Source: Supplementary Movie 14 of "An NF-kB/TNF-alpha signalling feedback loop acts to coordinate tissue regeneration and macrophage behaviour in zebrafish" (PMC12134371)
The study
The authors cut off the tip of the tailfin of living, anaesthetised zebrafish larvae (about 2-3 days old), film macrophages, and test what NF-kB and TNF-alpha signalling do in their response to injury.

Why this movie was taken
It belongs to a pair comparing control larvae with larvae whose macrophages express IkBA-SR, a form of IkB-alpha that blocks NF-kB activation. By the supplementary list this is the IkBA-SR larva (fms:gal4; UAS:NfsB-mCherry; UAS:IkBA-SR); the main text numbers the pair differently, so it could be the control. Macrophages are labelled with mCherry, shown in magenta; no other marker is shown. Single panel, a projection of a time-lapse, injury to the right. The clock is stated to be hours:minutes and runs from 00:00 to 20:41 over 306 frames, about 4 min apart. The delay between amputation and 00:00 is not stated. No scale bar.

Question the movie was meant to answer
How do macrophages move in the injured tail over time, in path, speed and position relative to the cut edge?

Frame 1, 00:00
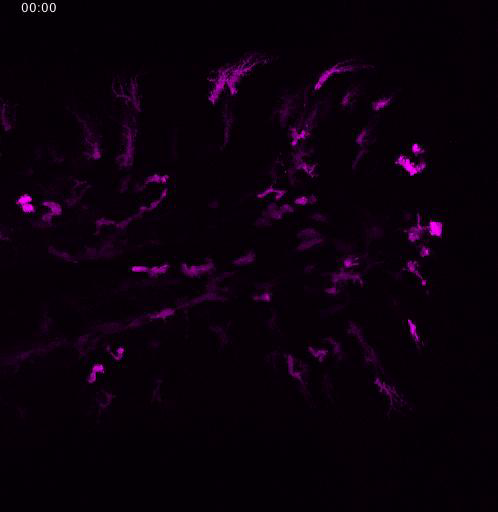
The tailfin of a zebrafish larva is a thin epidermal fold around mesenchyme, flanking the end of the body axis, and macrophages patrol it. In other larval work, amputation releases cues such as hydrogen peroxide and ATP, and macrophages crawl through the tissue to the cut, where they clear debris and signal to regenerating cells, some of them making TNF-alpha. IkB-alpha normally holds NF-kB in the cytoplasm until it is degraded; IkBA-SR should keep NF-kB off, so this movie, if it is the IkBA-SR larva, asks whether macrophages need that pathway to travel to, or stay at, the wound. mCherry reports fms-driven expression, not NF-kB activity.

Macrophages already occupy the injured end: several bright, compact or short-armed cells lie in a loose row at the far right, probably just behind the cut, whose edge is unlabelled. Since the delay after amputation is unknown, these may be early recruits or residents. Many other cells remain spread through the tail, some rounded, others elongated along its axis, suggesting a reserve not yet drawn in. The feathery, fan-shaped cells in the fin folds may not be macrophages; fms is also active in xanthophores, and mesenchymal cells take similar shapes. Movement will help separate them.

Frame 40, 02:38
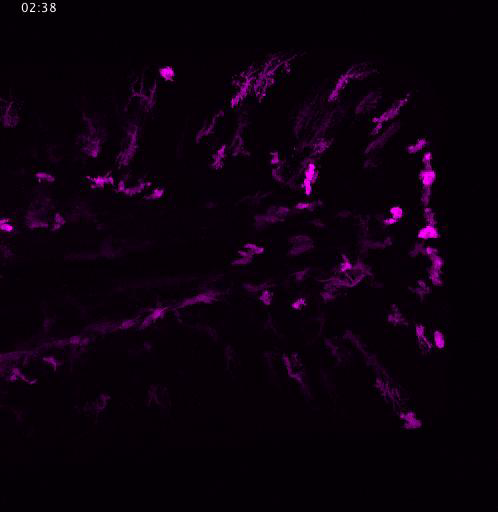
Macrophages are gathering at the wound: the loose cluster behind the cut has become a nearly continuous column along the middle of the stump, with compact, bright cells pressed end to end. The build-up is not steady. One bright cell near the dorsal end of the row apparently slides along the edge toward the body axis by about 00:30, and bright macrophage area at the edge falls by about a fifth over the first hour before reaching roughly 1.7 times its starting value by 02:38. The cells line up and go no further, which probably marks the cut edge itself. At least part of the gain looks like recruitment, since a branched cell in the dorsal fin appears to step toward the column between about 00:57 and 01:38, repeatedly changing its arms, as expected of a macrophage pulling itself through tissue.

Away from the wound, recruitment is not uniform: other mobile cells wander near the fin margins or along the trunk. The feathery fin-fold cells keep their shape, so they are probably xanthophores, which depend on the fms gene (PMC10997200), or mesenchyme. Those in the dorsal fin slide toward the cut by about one macrophage length, mostly in the first half hour, while dorsal feathery cells nearer the trunk hold still, so the stump itself probably relaxes toward the wound, unless the larva settled in its mount. If this is the IkBA-SR larva, blocking NF-kB has not abolished arrival, though only the control can show whether it is slowed.

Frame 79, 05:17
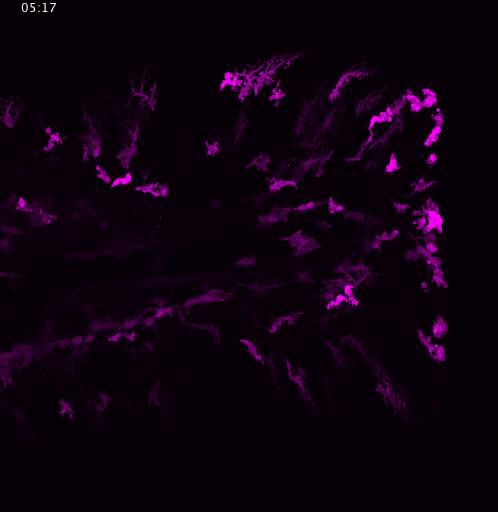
Macrophages now spread along the cut edge instead of only packing its middle, and bright macrophage area there rises by about half. By 03:07 a bright cell sits at the dorsal corner of the stump, and by 05:17 several form a curved chain there. Over the same hours the column's upper part breaks into separate cells, while the group level with the body axis stays dense. The edge is therefore probably a dynamic zone, with cells shuffling sideways as others arrive.

Arrival continues from both fins. A cell at the ventral fin margin appears to reach the ventral edge group by about 03:31, and near the dorsal corner a macrophage stretches out a long, thin tail, as expected when a crawling cell's rear lags behind its front. Other macrophages still roam the trunk, and one touches a feathery fin-fold cell that has not moved, supporting their separate identities. If this is the IkBA-SR larva, its macrophages remain strongly motile; departure from the wound is not established.

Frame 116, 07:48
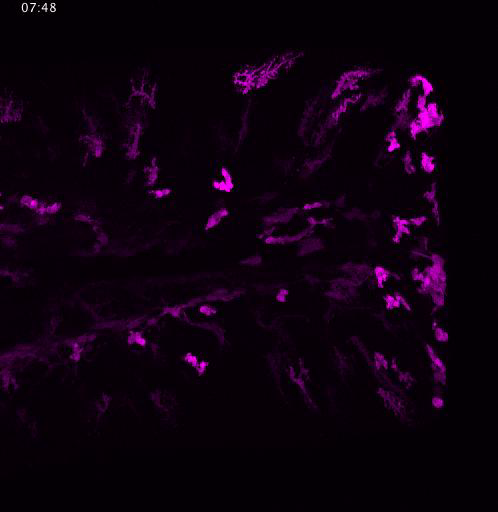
Macrophages reshuffle at the edge and then arrive in the largest wave so far. The dorsal corner, crowded at 05:17, is nearly empty by 05:54; macrophages run trunkward along the dorsal margin from about 05:30 and are bunched there, well back, at 06:18. They or others then travel back along the same margin from 06:26, and the corner refills within minutes at 06:38, becoming a dense mass by 07:48. The margin therefore looks like a two-way route to the corner, though unlabelled individuals cannot be matched with certainty. Bright macrophage area along the whole edge roughly doubles between 06:14 and 07:31, so this is net accumulation as well as turnover.

Much of the gain lies beside the body axis, where a dense patch forms just ventral to it from about 06:40, while the earlier group at its dorsal side thins. Ventrally, cells chain to the lower corner around 06:30, then spread into separate bodies. One cell probably travels from above the body axis around 06:59 to just behind the dorsal edge by 07:48. Farther away, a bright cell comes and goes at one dorsal feathery cell, whose framework stays put. If NF-kB is blocked here, macrophages can still arrive in force and change direction.

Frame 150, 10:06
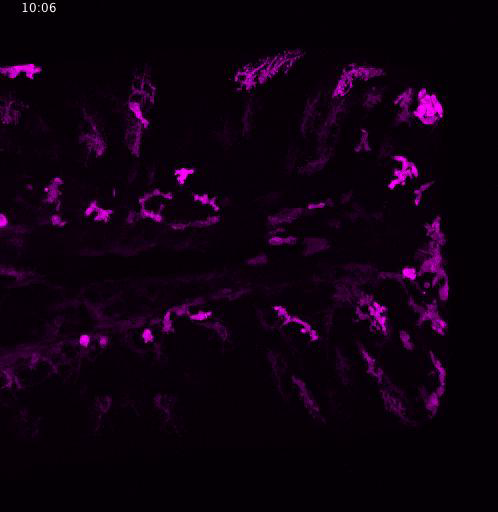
Macrophages now combine holding at the wound with long round trips behind it. At the dorsal corner they repeatedly condense and loosen: separate cells at 08:12 are packed by 08:45, spread again at 09:34, and form a compact, rounded clump at 10:06, probably around debris or a shared local cue. Between 09:42 and 10:06, a ring-shaped cell beside the clump seems to become a branched cell slightly farther back. In the middle of the edge, macrophages surround round unlabelled spaces from about 08:57; these could be phagosomes, but also gaps or unlabelled cells.

The clearest single path so far runs along the dorsal fin margin. A bright macrophage comes in from the trunk at 08:57, runs woundward past one feathery cell and reaches the next by about 09:17, covering roughly two thirds of the stump's height in some 20 to 25 minutes. It then turns round, heads back toward the trunk by 09:34, and one more short reversal follows around 09:42. By 10:06 a macrophage is back near where it entered. This traffic started in the trunk, so it is a search along the margin and not a departure from the wound. If NF-kB is blocked here, neither clustering nor rapid directed crawling is abolished.

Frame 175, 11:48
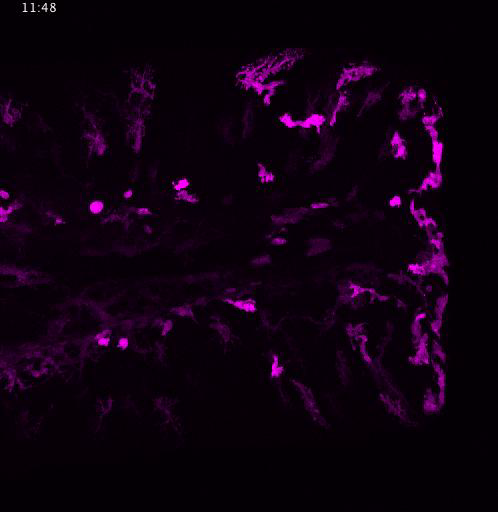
Macrophages at the wound have gone from clumping to lining it. The dorsal clump opens by 10:22, and by 10:38 its cells stretch along the edge in a chain. That chain breaks and re-forms until, at 11:48, thin macrophages lie nearly end to end from corner to corner. They probably crawl along a boundary they do not cross, perhaps following debris or matrix. The rounded cell beside the middle column becomes lobed from about 10:59, so rounding there looks like a pause.

Outward movement now has a path that can be followed frame by frame. The branched macrophage that stood about two cell lengths behind the edge at 10:06 backs away, trails a long, curled tail pointing toward the wound at 10:22, and is well trunkward by 10:38, a retreat of about a third of the stump's height in half an hour. Later cells there wander rather than leave steadily. Along the dorsal margin, bright cells appear progressively nearer the wound from 10:22 to 10:59, so that route again carries cells inward. If NF-kB is blocked here, edge-holding and retreat both persist.

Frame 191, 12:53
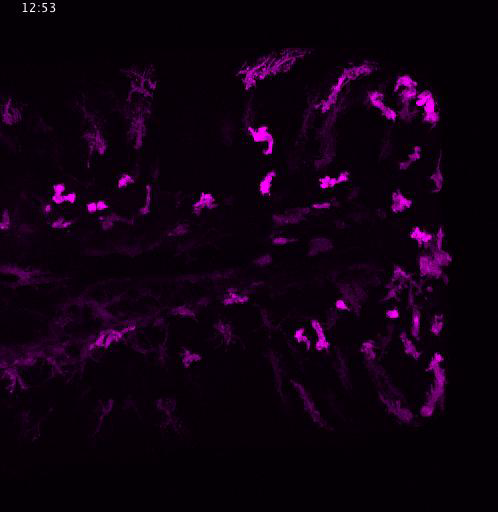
Macrophages have stepped back from part of the wound margin, so lining the edge was a passing arrangement. The chain kinks and splits by 12:00, branched cells lie behind it by 12:08, and by 12:20 the stretch between the dorsal corner and the body axis is sparse, while the corner itself stays occupied. Some cells there draw into a crescent at 12:32, then separate again. An elongated macrophage just behind the edge at 12:41 is still there at 12:53, and another, which came down from the feathery cell nearest the wound, lies farther trunkward, so this thinning is mostly a short withdrawal rather than an exodus. The dense patch level with the body axis persists throughout, perhaps holding debris or a stronger local cue.

In the trunk, above the body axis, a macrophage stays smooth and round in one place until 12:32, becomes two touching lobes by 12:41 and a separating pair at 12:53. The pair together has nearly the same area and signal as the single sphere, as expected if one cell split and not if a neighbour joined it. This is probably a division, although no nuclear marker confirms it, so local proliferation may add to the macrophage pool alongside migration.

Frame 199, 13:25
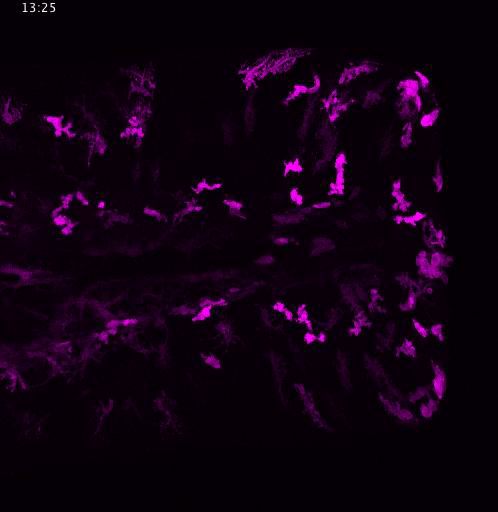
Macrophages now move both ways through the dorsal fin. A brightly labelled macrophage enters from the trunk along the dorsal margin at 13:05, stretches along it, and moves toward the wound and into the fin by 13:21, apparently turning back by 13:25. Near the wound, macrophages flatten along the margin over a feathery cell from 12:57, and one is probably trunkward of it by 13:25. Between them, a branched macrophage repeatedly re-forms its arms, hesitates, then advances woundward after 13:13. Such stop-and-go movement suggests frequent repolarisation, with the margin perhaps serving as a guide. Another macrophage climbs from above the body axis onto a dorsal feathery cell that stays put.

At the dorsal corner, macrophages curl into a ring around a dimmer centre until 13:13, then partly separate; they may be handling shared debris. The patch level with the body axis persists. The probable daughter pair cannot be followed after 12:57, when a neighbouring macrophage merges with it in outline, so the fate of the two cells is unknown.

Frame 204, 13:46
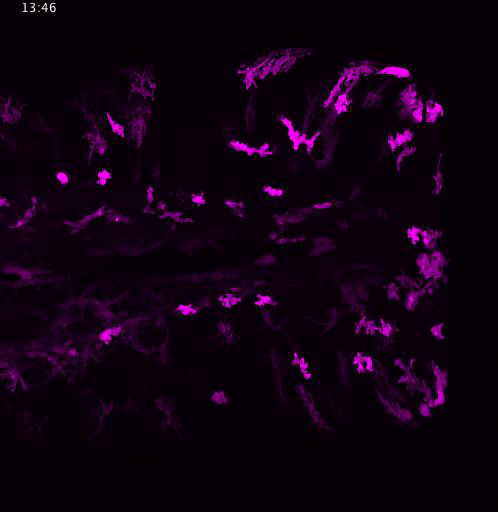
Macrophages cross the dorsal fin in both directions over this interval, using the feathery cells as stopping points rather than endpoints. The one that had climbed onto the feathery cell nearer the trunk leaves after 13:38, is out in open fin at 13:42, and by 13:46 is stretched well toward the wound, so a slow search there probably gave way to a fast run. Its path is inferred from position. Meanwhile another macrophage appears to climb from near the body axis to the feathery cell by the wound, elongating up to 13:34 and compacting there by 13:46. A neighbour peels off that cell trunkward from 13:34, then probably turns deeper into the fin as a forked body.

At the edge, one macrophage works dorsally just behind the margin, while the dorsal-corner cells briefly re-form a ring at 13:42, suggesting repeated visits to a shared target. The patch level with the body axis persists. If NF-kB is blocked here, woundward travel still continues this late, alongside local wandering.

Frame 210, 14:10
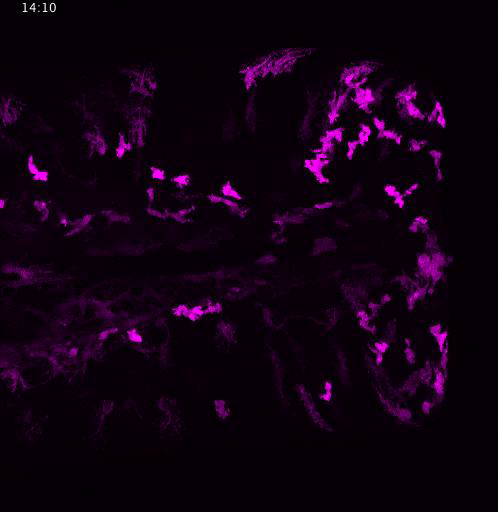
Macrophages in the dorsal fin briefly gather into a shared cluster behind the wound, then disperse. The stretched runner and the forked cell converge on the inner end of the feathery cell nearest the wound by 13:54, probably joined by the macrophage sliding down that cell. They compact at 13:58, re-extend arms, and at 14:06 enclose several dark spaces, which could be phagocytic vacuoles or gaps between interlocked cells. By 14:10 the mass loosens into separate bodies, part of a broken chain across the fin. Shared debris or mutual attraction could explain this, but the woundward run paused here short of the edge.

Meanwhile a macrophage on the dorsal margin stretches and reaches the corner cells by 13:54. Just dorsal to the persistent patch, a macrophage elongates at 14:06 and is a forked body at 14:10, shifted mainly dorsally and only about two cell lengths behind the edge, so it is repositioning along the stump and has not clearly left the wound. Below the body axis, three macrophages draw together, the two nearer the wound moving trunkward. If NF-kB is blocked here, macrophages can still converge, separate and shift along the edge.

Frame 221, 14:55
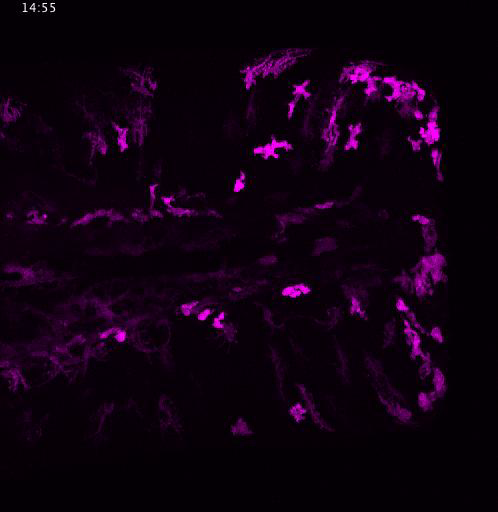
Macrophages sort into a retained arc at the wound and roaming cells behind it. Around the feathery cell nearest the wound, they alternately scatter and regroup. One bright macrophage stretches beside the body axis from 14:18, becomes star-shaped at 14:30, joins others on the feathery cell by 14:47 and is probably the one trunkward in open fin at 14:55. More dorsally, a macrophage appears to shuttle between the two feathery cells: at the trunkward one at 14:26, back at 14:30, between them again at 14:39 and 14:55. Such reversals suggest local search rather than a steady gradient.

The edge still gathers cells by two routes. The forked macrophage that had stepped back from above the axis-level patch wavers just behind the edge, then crawls dorsally after 14:31 and meets the corner cells by 14:47. At the same time macrophages bridge the dorsal margin to the corner, which holds a dense arc by 14:55. Ventrally, a macrophage from behind the edge lingers, then probably rounds up farther trunkward, while the trio below the axis separates. The axis-level patch persists. If NF-kB is blocked here, edge clustering and roaming both continue.

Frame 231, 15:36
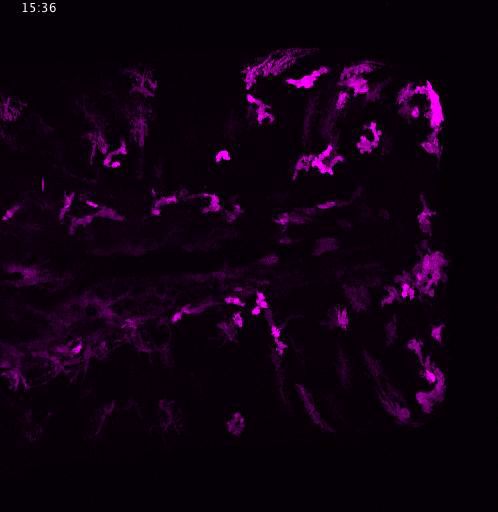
Macrophages at the dorsal corner concentrate onto the cut face while those behind it keep searching. Their bridge along the dorsal margin breaks by 15:15; the corner cells pack into a bright wedge at 15:23, then flatten along the edge by 15:36, as if spreading against a barrier or shared debris. Around the feathery cell nearest the wound, macrophages form a ring at 15:03, scatter, and line both sides at 15:27. Contacts this brief suggest repeated inspection.

In the ventral fin, a macrophage near the margin stretches along a faint strand at 15:15, forks at 15:27 and is probably the cell near the body axis by 15:36, so fin mesenchyme or matrix may guide it trunkward. Just below the axis, another appears to move trunkward, return by 15:15–15:23, then retreat again, reversing within minutes. The axis-level patch persists, with lobed cells against its trunkward side. If NF-kB is blocked here, guided crawling and repolarisation continue.

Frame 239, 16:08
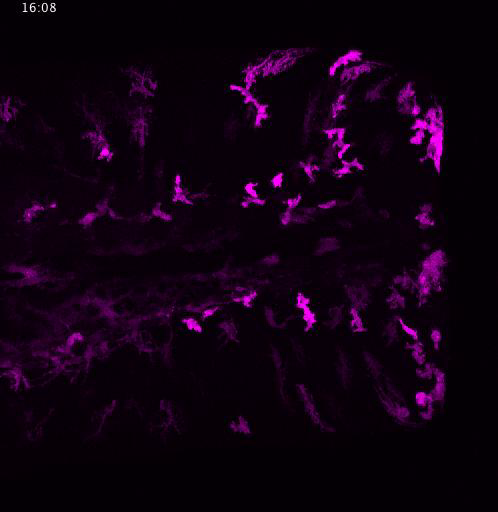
Macrophages in the dorsal fin keep searching in loops. One near the trunkward feathery cell probably drops deeper into the fin by 15:40, runs farther trunkward by 15:56, then turns back, lying stretched against that feathery cell at 16:08. On the dorsal margin, another retreats trunkward from 15:40 to 15:56 and returns woundward by 16:08. Around the feathery cell nearest the wound, macrophages form an open lattice, compact around dark round spaces at 16:04, then re-extend arms within minutes. That speed favours gaps between contacting cells over stable phagosomes, while neighbours trail off toward the body axis.

At the dorsal corner, flattened macrophages pull back into a ring by 15:48, then return and spread farther along the cut face by 16:08, so flattening there is a reversible hold. Below the axis, one macrophage probably moves woundward from 15:56 and meets another by 16:08, a local reversal of earlier trunkward traffic. The axis-level patch persists. If NF-kB is blocked here, repolarisation and return to the edge still occur.

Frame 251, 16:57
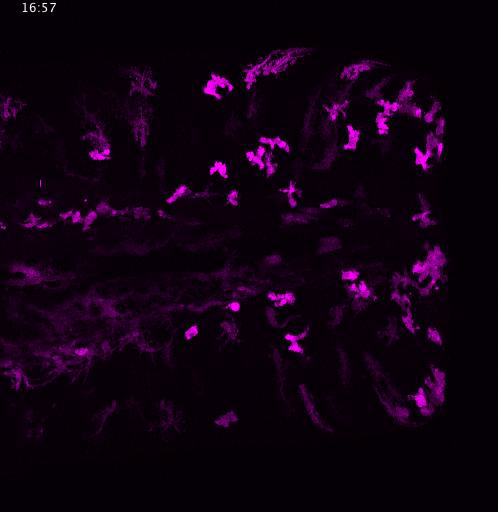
Macrophages in the dorsal fin shift trunkward as a loose group. The lattice around the feathery cell nearest the wound slides to its inner end by 16:24, gathers in open fin by 16:41, then breaks up. The margin macrophage flattens near the trunkward feathery cell at 16:24, then probably drops into this group; one bright cell continues past that feathery cell by 16:57.

At the edge, one macrophage leaves the dorsal corner and crawls along the cut: it stretches away at 16:12, is partway by 16:29 and merges with the axis-level patch by about 16:37. The two dense sites therefore exchange cells along the edge. Another probably crosses the body axis: it is bright at the dorsal side at 16:45, stretched over the axis at 16:49, and a new cell joins the ventral group by 16:57. The projection cannot show its depth, but the fins seem to share roaming cells.

The dorsal-corner macrophages thin out by 16:57 as others appear behind them, consistent with partial retreat. In the trunk, a macrophage is smooth and round from about 16:12 to 16:45, then stretches out as apparently one cell, so this was probably a pause and not a division. If NF-kB is blocked here, long-range roaming persists.

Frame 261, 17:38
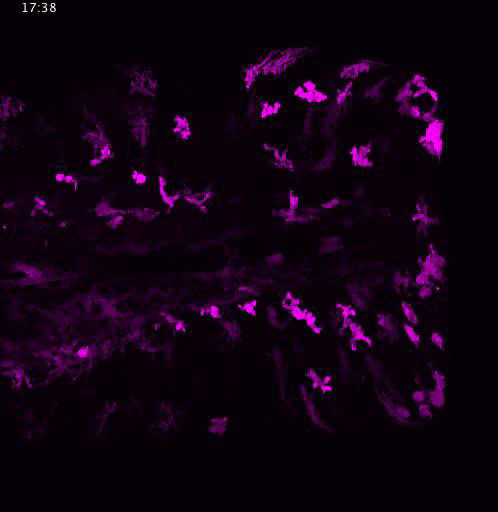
Macrophages at the dorsal corner reassemble at the wound, so the thinning at 16:57 was a brief reshuffle rather than a retreat. One or more flatten brightly along the cut face by 17:05, and by 17:38 a compact wedge lies there beside a ring around a dark centre at the corner. Part of that ring is a weakly labelled body that keeps its place when macrophages come and go, so they may be returning to a fixed fin cell there, or to a lasting cue or debris. The axis-level patch persists.

Behind the edge, the loose dorsal group splits. Some cells reach toward the body axis by 17:09, touch the star-shaped macrophage there, then draw back into the fin by 17:17; another probably continues trunkward, long and thin at 17:25, compact by 17:38. The margin macrophage turns woundward past the trunkward feathery cell. Ventrally, macrophages stretch, meet and separate in mid-fin.

Above the axis in the trunk, a lobed macrophage at 17:25 is one compact body at 17:30 to 17:34 and two-lobed at 17:38, which fits shape changes of a single crawling cell better than division. If NF-kB is blocked here, macrophages can still regroup at the edge this late.

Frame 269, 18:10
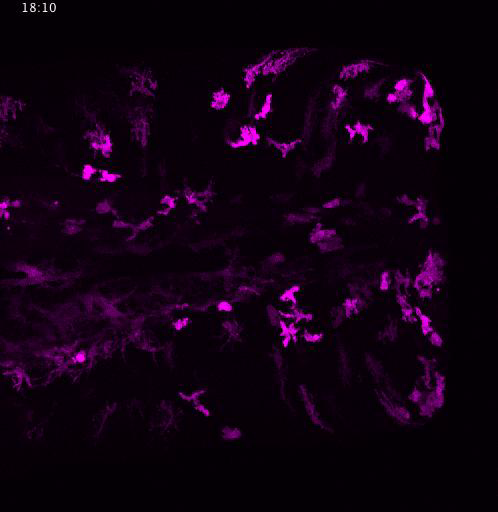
Macrophages behind the wound pause and then run. In the ventral fin, one lingers beside a faint fin strand until 17:58, then heads trunkward and is a forked body well away from the cut by 18:10. Dorsally, macrophages gather on the trunkward feathery cell by 17:54, compact there, then stretch off deeper and trunkward, again treating it as a stop. Nearer the wound, another loops toward the margin and back.

The star-shaped macrophage above the body axis extends toward it by 17:50, moves onto a weakly labelled body over the axis at 17:54, and by 18:10 lies spread across it, with signal there about two and a half times higher than before. It has reached the axis but not the opposite fin, perhaps inspecting or adhering to that body.

Corner macrophages flatten thinly along the dorsal edge by 18:10, and the axis-level patch persists. If NF-kB is blocked here, run-and-pause crawling continues.

In the trunk, two separate compact macrophages come side by side by 18:10, a reminder that touching bodies there need not be daughters.

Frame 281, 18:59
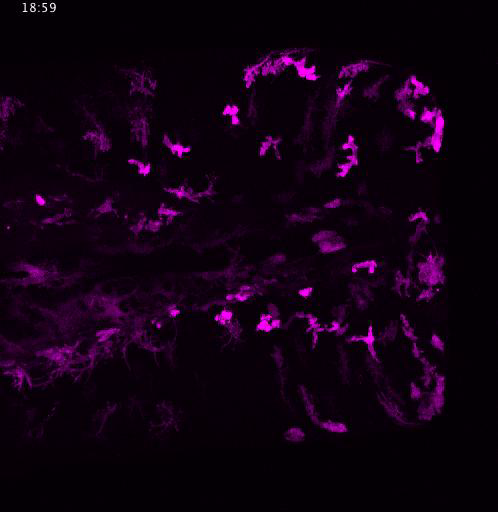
Macrophages behind the wound make repeated visits to local targets rather than committing to one direction. In the dorsal fin, one branched macrophage probably drops to an elongated, stationary cell above the body axis at 18:35, is back in the fin at 18:43, touches it again at 18:51 and withdraws by 18:59. Such quick reversals suggest repolarisation around a local target. Another climbs from mid-fin onto the trunkward feathery cell by 18:35, runs along the margin past it by 18:51, then turns back.

Traffic nearer the trunk now leans woundward: two dorsal macrophages advance toward the fin, and pale bodies slide along the ventral margin toward the cut, perhaps including the forked one that had run trunkward.

Corner macrophages flatten along the edge at 18:43, then bunch again; the axis-level patch persists. If NF-kB is blocked here, both searching and edge-holding continue. The macrophage that spread over the axis stays put and keeps its signal, so it has settled there rather than crossing to the ventral fin.

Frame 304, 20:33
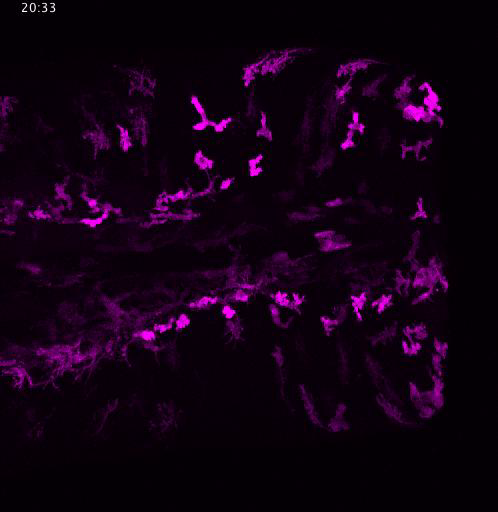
Macrophages go on patrolling behind an edge that is still occupied but slightly less crowded. The brightest macrophage area along the cut is about a fifth below its 18:00 level, while total signal there has dropped far less, so some cells have probably thinned or moved off without the response ending. In the dorsal fin, the one on the trunkward feathery cell drops into open fin by 19:15 and, after revisiting that feathery cell around 19:56, is probably well trunkward by 20:16. Nearer the wound, another runs deeper and trunkward by 19:15, then returns close to its start by 19:48. One run and one loop, side by side, suggest local repolarisation rather than a shared outward gradient.

Ventrally, a macrophage rounds up and contacts the axis-level patch by 20:00, after which an elongated one lies trunkward of it at 20:16, consistent with a brief visit. Another probably loops to the ventral margin by 20:00 and nears the edge group by 20:33.

Trunk macrophages increasingly string along both sides of the body axis, possibly guided by vessels, which larval macrophages use as routes after other injuries (PMC7604347), or by tissue boundaries. The dorsal corner stays crowded. If NF-kB is blocked here, edge-holding and roaming still coexist. The macrophage spread over the axis remains there.

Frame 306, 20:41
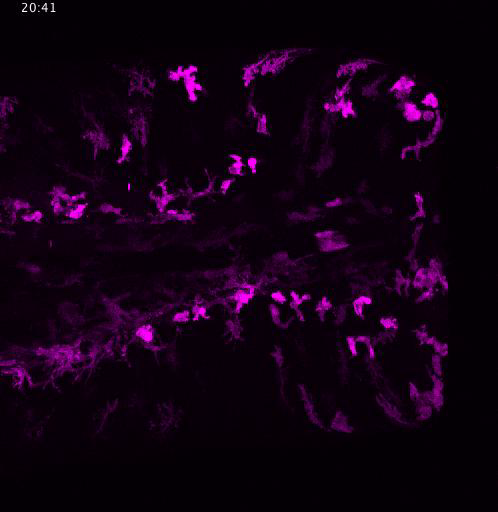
Macrophages are still crawling and reversing when the recording ends, over 20 hours in. In the dorsal fin, the forked macrophage trunkward of the feathery cells pulls itself to the dorsal margin by 20:37, then stays there reshaping its arms: a quick run, then local probing. Deeper in, another runs woundward, touches its neighbour by 20:37 and is separate again by 20:41. A third climbs onto the feathery cell nearest the wound, one more visit to that stop.

At the dorsal corner, the clump loosens into rounded bodies while a thin arc spreads along the cut edge, again suggesting reversible holding. Ventrally, one macrophage probably joins the edge chain as another appears as an arched cell behind it. The axis-level patch persists.

If this is the IkBA-SR larva, blocking NF-kB leaves motility, edge-holding and turnover intact; whether speed or residence time changes needs tracking against the control.

